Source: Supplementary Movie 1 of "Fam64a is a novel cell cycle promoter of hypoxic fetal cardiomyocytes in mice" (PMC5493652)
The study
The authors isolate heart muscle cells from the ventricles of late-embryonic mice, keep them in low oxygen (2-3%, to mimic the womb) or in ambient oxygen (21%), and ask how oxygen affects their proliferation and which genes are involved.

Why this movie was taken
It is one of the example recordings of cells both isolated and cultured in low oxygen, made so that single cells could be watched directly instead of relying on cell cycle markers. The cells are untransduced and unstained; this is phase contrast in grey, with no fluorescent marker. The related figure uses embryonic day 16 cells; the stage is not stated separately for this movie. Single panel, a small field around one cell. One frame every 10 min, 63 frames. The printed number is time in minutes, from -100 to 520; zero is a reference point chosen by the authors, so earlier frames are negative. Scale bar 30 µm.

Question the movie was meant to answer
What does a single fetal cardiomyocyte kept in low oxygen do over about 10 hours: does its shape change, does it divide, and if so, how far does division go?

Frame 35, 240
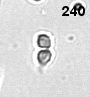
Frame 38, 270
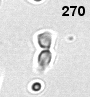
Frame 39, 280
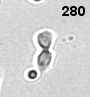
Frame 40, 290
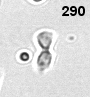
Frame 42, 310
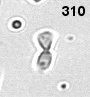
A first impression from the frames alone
Separation looks two-phase: the furrow closes fast, the waist widens and holds, then a cleft opens inside it. Seen: the link is about 5 µm wide at 240, widens to about 8 µm from 250, and stays 8-10 µm wide until about 370 with dark borders on each side of a pale neck. It does not thin progressively. From 400 a bright gap appears within the still broad waist. Known: a usual intercellular bridge thins to a midbody of about 1-2 µm. Inference: either the sisters re-adhered over a hidden thin bridge and later separated part of that contact, or the furrow relaxed and a second separation step followed. The second reading would matter for how cardiomyocytes escape binucleation.

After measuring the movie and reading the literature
Sister heart cells pinch, then press together
After a fetal mouse heart cell pinches in two, its daughters stay side by side and their joint widens while a pale boundary line brightens; this fits ordinary division followed by sister-cell contact, and an unlabelled movie cannot show whether there was a second separation step.

The test that would settle this, a membrane or midbody label with a cytoplasmic continuity assay, cannot be run: the cell is unlabelled and is one cell at 1.2 µm per pixel. A normal 1-2 µm bridge would be invisible here, so its absence means nothing.

The reader saw a furrow that closes fast, a waist that widens and holds, and a cleft that then opens. Part of this is in the pixels. The waist falls to 4.9 µm at 240 min, regrows to 8.4 by 270 and stays near 8-9 until 350. It does not taper. But widening resumes by 360, before the line is bright, and continues to about 15 µm at 440-450. A line paler than its flanks crosses the joint from early on; it goes from 39 grey levels below background at 320 to 22 above at 410 and 29 above at 520. Most of that rise falls within 380-410, which favours the reader's sense of an opening. Nearby debris keeps its contrast, so focus did not jump. The cells' dark rims fade (-128 at 320, -90 at 410), consistent with flattening.

Other recordings favour an ordinary reading. All 3 cardiomyocytes whose waist can be scored (Movies 1, 2, 4-1) pinch and then keep a broad joint with a boundary line; two other cardiomyocyte movies could not be scored. The one fibroblast's daughters crawl apart in about half an hour. Fig 2a shows a further cell with a bright line across a broad joint at 200 and 620 min. One result cuts against pure optics: in Movie 2 the daughters also flatten, but their line stays dark. So the bright line here may include a narrow real gap.

My reading, inferred, is cytokinesis over an unresolved bridge, then growth of contact between sisters that stay put and spread, perhaps with later partial parting. That is the reader's first option. The second, a relaxed furrow followed by a new cut, has no positive evidence but is not excluded, since the neck is grey at 280-380. Nothing here tests binucleation; the paper counts such events as complete divisions and reports mononucleate daughters.

The paper shows this appearance without discussing it and plots cytokinesis at about 35 min. The nearest paper opened, PMC4610218, describes a new junction expanding after furrowing in zebrafish endothelium. What remains is a contact-width time course in one cardiomyocyte: a small detail, not a mechanism.

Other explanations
1. Furrow relaxes into a wide cytoplasmic neck, then a second cut: about 6%. For: re-widening, grey neck at 280-380, quick brightening at 380-410. Against: a paler cross-line persists, widening continues while it brightens, and Movies 2 and 4-1 keep a boundary line. Not excluded.
2. Sisters re-contacted and then truly parted along part of the contact after 390: about 35%, a sub-case of the best explanation and the first reader's first option. For: the line exceeds background; it is dark in Movie 2, so optics alone is not enough; Movie 2's sisters partly part late, with a gap in Fig 2c. Against: outer width keeps growing, and the gap stays narrow.
3. Halo and flattening alone make the line: possible contributor. For: rims fade in parallel and halos saturate. Against: dark line in Movie 2; a focus jump is unlikely given the stable debris.
4. The wide waist is only overlapping cell edges over a normal bridge: cannot be separated from the best explanation at 1.2 µm/px.

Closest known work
Nearest, PMC4610218 (opened, passages): zebrafish endothelial cells furrow to a thin bridge, then deposit junction material at the division plane that expands into a de novo junction between daughters. Same: pinch first, contact expands afterwards. Differs: labelled, in vivo, another cell type and species.
PMC5493652 (opened, source): shows the same appearance in Fig 2a,b and Movie 4-1 without describing contact regrowth.
PMC3268111 (opened, passages): E-cadherin and hDlg at the midbody ring in epithelial cells, suggested to help form the daughter-daughter junction; no contact-width time course.
PMC9730121 (opened, passages): review of abscission mechanics, including migration-driven splitting after failed cytokinesis; background for rival 1 only.
PMC5823655: abstract only.
Left as new: only a contact-width time course in one unlabelled cardiomyocyte. Nine searches returned no cardiomyocyte paper on it; they also failed to return known cardiomyocyte midbody papers, so this absence is weak.

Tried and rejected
A first row-by-row waist estimate jumped rows at 360-380 and broke after 400; replaced by lateral-halo edges. Minima after about 450, and at 410, are contaminated by the bright line and not used. Movie 2 absolute pinch width from a fixed tilted band is not trusted (about 13 µm at 130 although the pinch is visibly narrower). Focus jump rejected on stable debris contrast. Duplicate frames rejected. My earlier wording that the line brightens smoothly and that rims halve over the same interval was too strong and is corrected.

